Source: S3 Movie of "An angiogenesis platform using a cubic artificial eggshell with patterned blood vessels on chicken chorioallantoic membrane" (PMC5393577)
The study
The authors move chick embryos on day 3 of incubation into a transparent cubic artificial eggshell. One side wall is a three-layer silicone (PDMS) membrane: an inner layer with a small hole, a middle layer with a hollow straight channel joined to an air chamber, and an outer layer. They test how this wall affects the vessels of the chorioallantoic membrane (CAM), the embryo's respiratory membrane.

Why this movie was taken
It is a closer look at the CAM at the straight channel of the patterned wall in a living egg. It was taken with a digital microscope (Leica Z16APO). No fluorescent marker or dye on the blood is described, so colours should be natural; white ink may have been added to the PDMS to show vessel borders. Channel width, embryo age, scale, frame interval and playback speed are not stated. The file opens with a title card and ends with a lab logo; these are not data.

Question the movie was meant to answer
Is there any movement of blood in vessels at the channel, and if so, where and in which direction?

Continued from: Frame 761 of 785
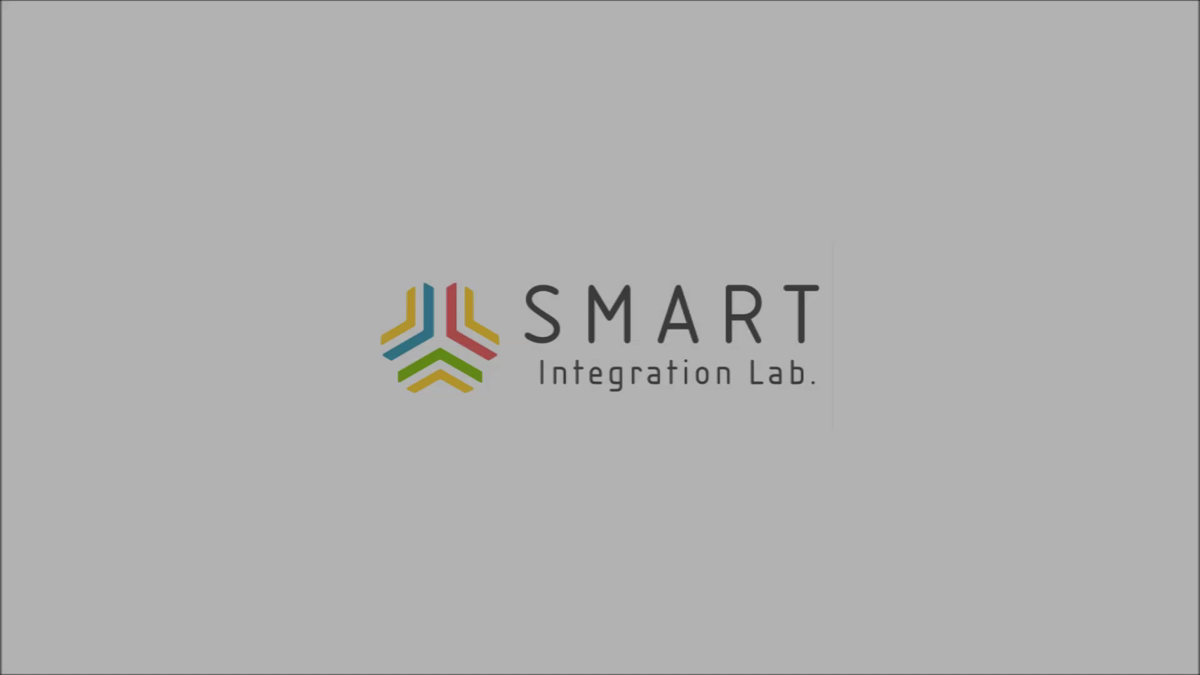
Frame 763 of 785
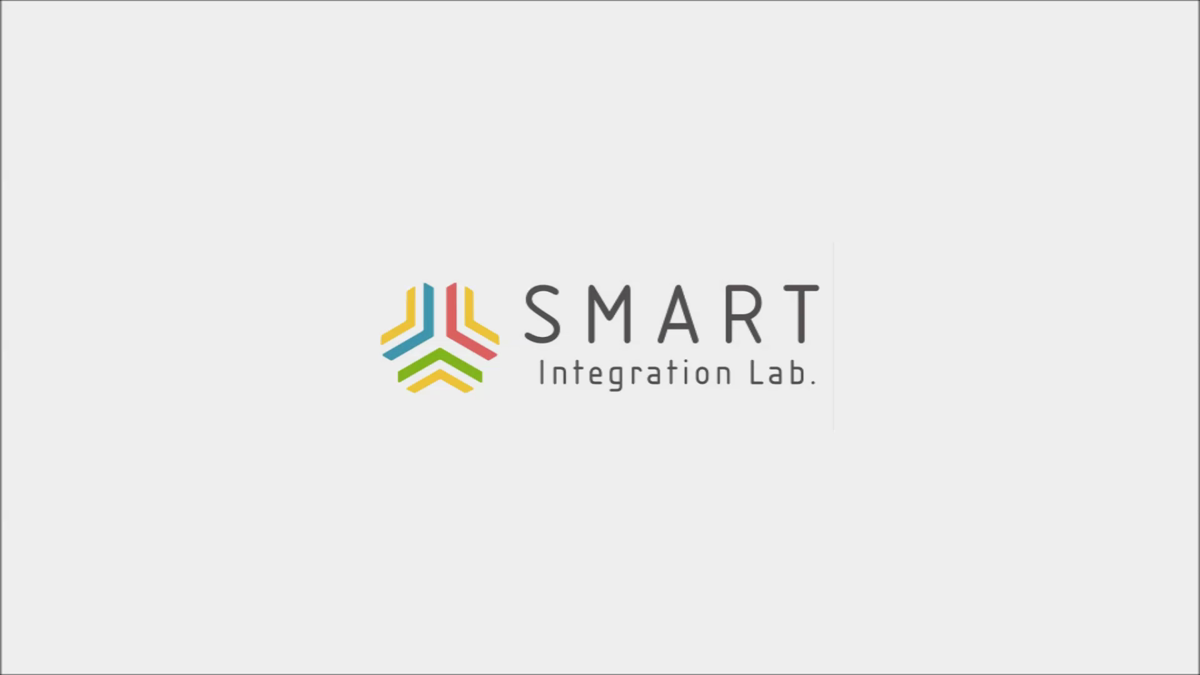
The CAM is not in view, and the lab logo simply reaches full brightness, so this interval says nothing further about its vessels or blood. The earlier tissue views remain the only evidence: vessels of steady calibre at both channels, with blood draining from the tissue's front into the slanting trunk at 500 µm and toward the round opening at 70 µm. Flow this steady shows that both beds are open and connected to a circulation. True speed, the depth of the supplying vessels and a firm heartbeat rhythm stay undecided.

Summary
The chorioallantoic membrane (CAM) serves as the chick embryo's lung: the heart sends blood through its vessels, where red cells take up oxygen, here probably through silicone. Haemoglobin makes the vessels visible. Frame interval is unstated, so times are frame numbers.

By frame 211, in the 500 µm channel, the CAM shows a connected hierarchy: trunks about 45 and 70 µm wide, a finer network, and vessels following the side wall and curving round a rounded end. The channel wall runs on past that end, so it is probably the tissue's leading edge. Through frame 449 blood flows while no vessel opens, empties or changes calibre.

From frame 511 to 755, at the 70 µm channel, vessels ring the round opening and converge into a lengthwise bundle, also stable and perfused. This is a separate view, not a later stage. Vessel growth itself was not seen.

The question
Yes, blood moves at both channels, and much of it in clear directions. At 500 µm (frames 211–449), of 108 vessel segments traced, 96 show one steady direction. Blood runs from the tissue's rounded front along the side wall, into the slanting trunk and across to the opposite wall at about 7 µm per frame. Fine vessels join that trunk from both sides, at about 2 µm per frame, so it is probably a vein. The trunk near the wide opening carries blood toward that opening; fine vessels leave it on both sides, so it may be an arteriole, but overlying vessels make this uncertain. Some fine vessels between the trunks drain toward the opening instead.

At 70 µm (frames 513–755), blood in the band runs toward the round opening at about 3–6 µm per frame, then on through the bridging vessel. Strands along the opposite wall go the same way, below 1 µm per frame. No inward flow was found. Non-living edges showed no such movement. True speeds are unknown without the playback rate. A heartbeat is not established: uneven playback steps mask it at 500 µm, and a faint rise and fall about every eight frames late in the 70 µm view is only suggestive.

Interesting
1. Vessels branch as a network at 500 µm but bundle at 70 µm (frames 231, 653). Narrow walls may suppress branching or gather existing vessels. The difference is clear, the cause a guess. Test: graded widths, several age-matched embryos, and gas-permeable versus oxygen-blocking walls, with depth imaging.

2. Blood leaves the tissue's front along the side wall at 500 µm (frames 231–449), but what feeds the front was not found. The outflow direction is fairly certain; the supply may lie deeper or pass through the rim. Test: inject fluorescent dextran, record filling order at high speed, then section the tissue.

3. All readable flow in the 70 µm bundle runs one way, toward the opening (frames 513–755), so the supply must lie beyond the view, deeper, or move too fast or faintly to follow. The mesh inside the ring fluctuates along its lines, so it is probably fine perfused vessels, not folds (frame 653). Test: confocal imaging with an endothelial lectin, and high-speed red-cell tracking in each strand and over the whole channel length.

